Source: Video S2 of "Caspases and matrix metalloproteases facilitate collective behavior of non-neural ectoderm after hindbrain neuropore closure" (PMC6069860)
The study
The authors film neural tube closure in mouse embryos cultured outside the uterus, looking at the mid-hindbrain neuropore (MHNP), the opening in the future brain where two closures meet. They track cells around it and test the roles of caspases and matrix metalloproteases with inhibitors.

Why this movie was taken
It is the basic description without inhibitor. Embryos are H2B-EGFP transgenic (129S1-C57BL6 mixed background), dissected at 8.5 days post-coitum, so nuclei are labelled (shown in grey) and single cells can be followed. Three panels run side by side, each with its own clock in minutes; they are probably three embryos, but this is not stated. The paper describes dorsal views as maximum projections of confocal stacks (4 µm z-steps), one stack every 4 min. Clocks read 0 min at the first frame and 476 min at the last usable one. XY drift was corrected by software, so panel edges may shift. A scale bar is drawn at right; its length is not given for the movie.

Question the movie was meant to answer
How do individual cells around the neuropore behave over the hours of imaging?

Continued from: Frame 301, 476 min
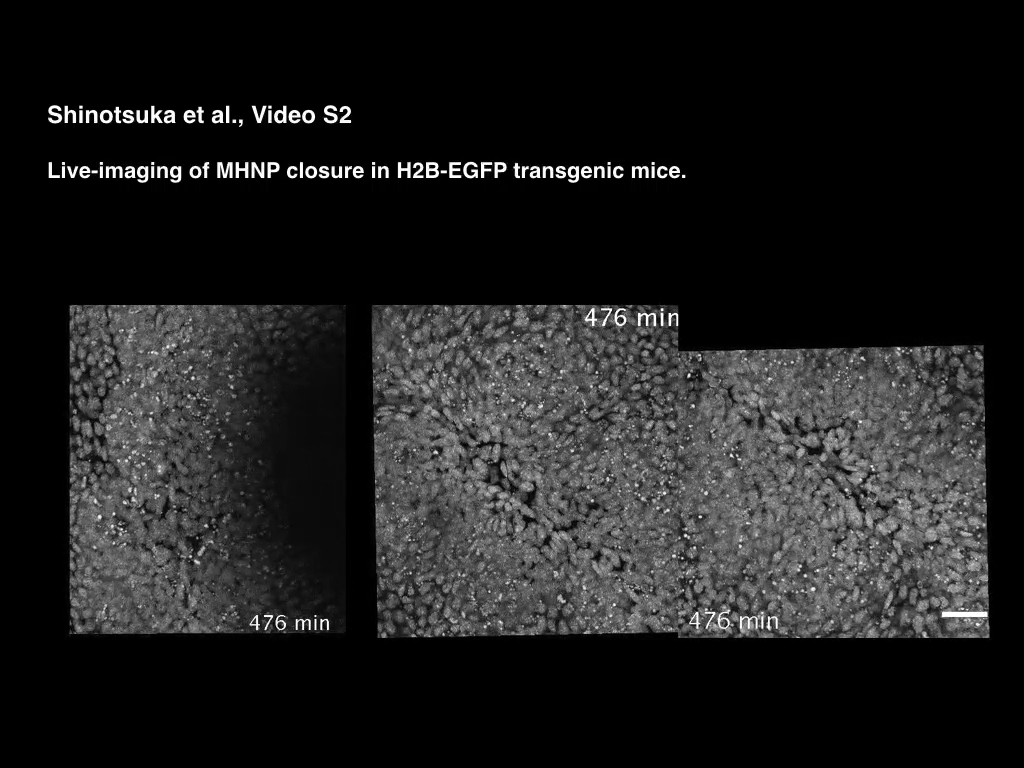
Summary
The mouse hindbrain closes its neuropore by bringing two nearly continuous rows of rim cells together at the midline. In other work, surface ectoderm leads this with an actomyosin purse string and directed movement (PMC8126771); H2B-EGFP reports only nuclei. At 0 min all three openings are pointed ellipses, and they shrink fastest at first. The first falls to less than half its length by 60 min, to a spot ringed by rounded nuclei by 112 min, and is gone by about 140 min. The second breaks into pockets between opposing nuclei by 188 min. The third keeps a star-shaped space that widens briefly around 240-264 min, with elongated nuclei pointing inward, then flattens to a slit by about 300 min and to small pockets by 416 min. Surrounding tissue converges until about 160-176 min, then spreads again. Midline nuclei keep rearranging to 476 min, while bright chromatin specks, probably from dying cells, multiply in the flanks. Fusion cannot be shown.

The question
The movie answers this partly. Rim cells advance as a cohesive row at the front of a sheet whose cells keep their relative places, not by scattering into the gap (0-112 min), and their nuclei stay rounded as opposing rows meet. Cells just behind them become elongated toward the closure point (188-264 min), then realign: a midline file forms at the first seam (188-264 min), fades above by 340 min and loosens by 476 min, while the second and third sites form longer diagonal seams (340-476 min). Many cells probably die and a few divide, one passing from condensation to anaphase between about 300 and 340 min. These are population patterns. Crowded nuclei and merged depths do not let me follow individuals throughout, so neighbour exchange, cell identity and driving forces remain unresolved.

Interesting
1. Nucleus-free pockets outlast apparent closure, and those in the second embryo double in area between about 264 and 340 min. Meanwhile the surrounding tissue, which had lost some 20-25% of its projected area by 160-176 min, regains it in all three embryos. Fluid pressure under the new roof could stretch the seams, as it thins the dorsal hindbrain in chick (PMC7618324). I am confident of the pockets, moderately of the reversal, since tilt or drift correction could contribute, and unsure of the cause. A membrane reporter with external dye, and venting the lumen, would test it.

2. Rounded rim nuclei sit inside a spoke-like array of elongated ones (264 min), suggesting two populations, perhaps leading and trailing surface ectoderm under tension. I am moderately sure of the pattern. Lineage markers and laser cuts, measuring recoil along and across the spokes, would test identity and force.

3. Bright specks accumulate in the flanks from about 110-190 min, before the last openings close, and keep rising, most steeply beside the first seam. In the study's caspase-inhibited embryos, flank specks stay few to the end, so most are probably caspase-dependent death. Whether this is normal or culture stress is open; fixed embryos of matched stage developed in utero would tell.

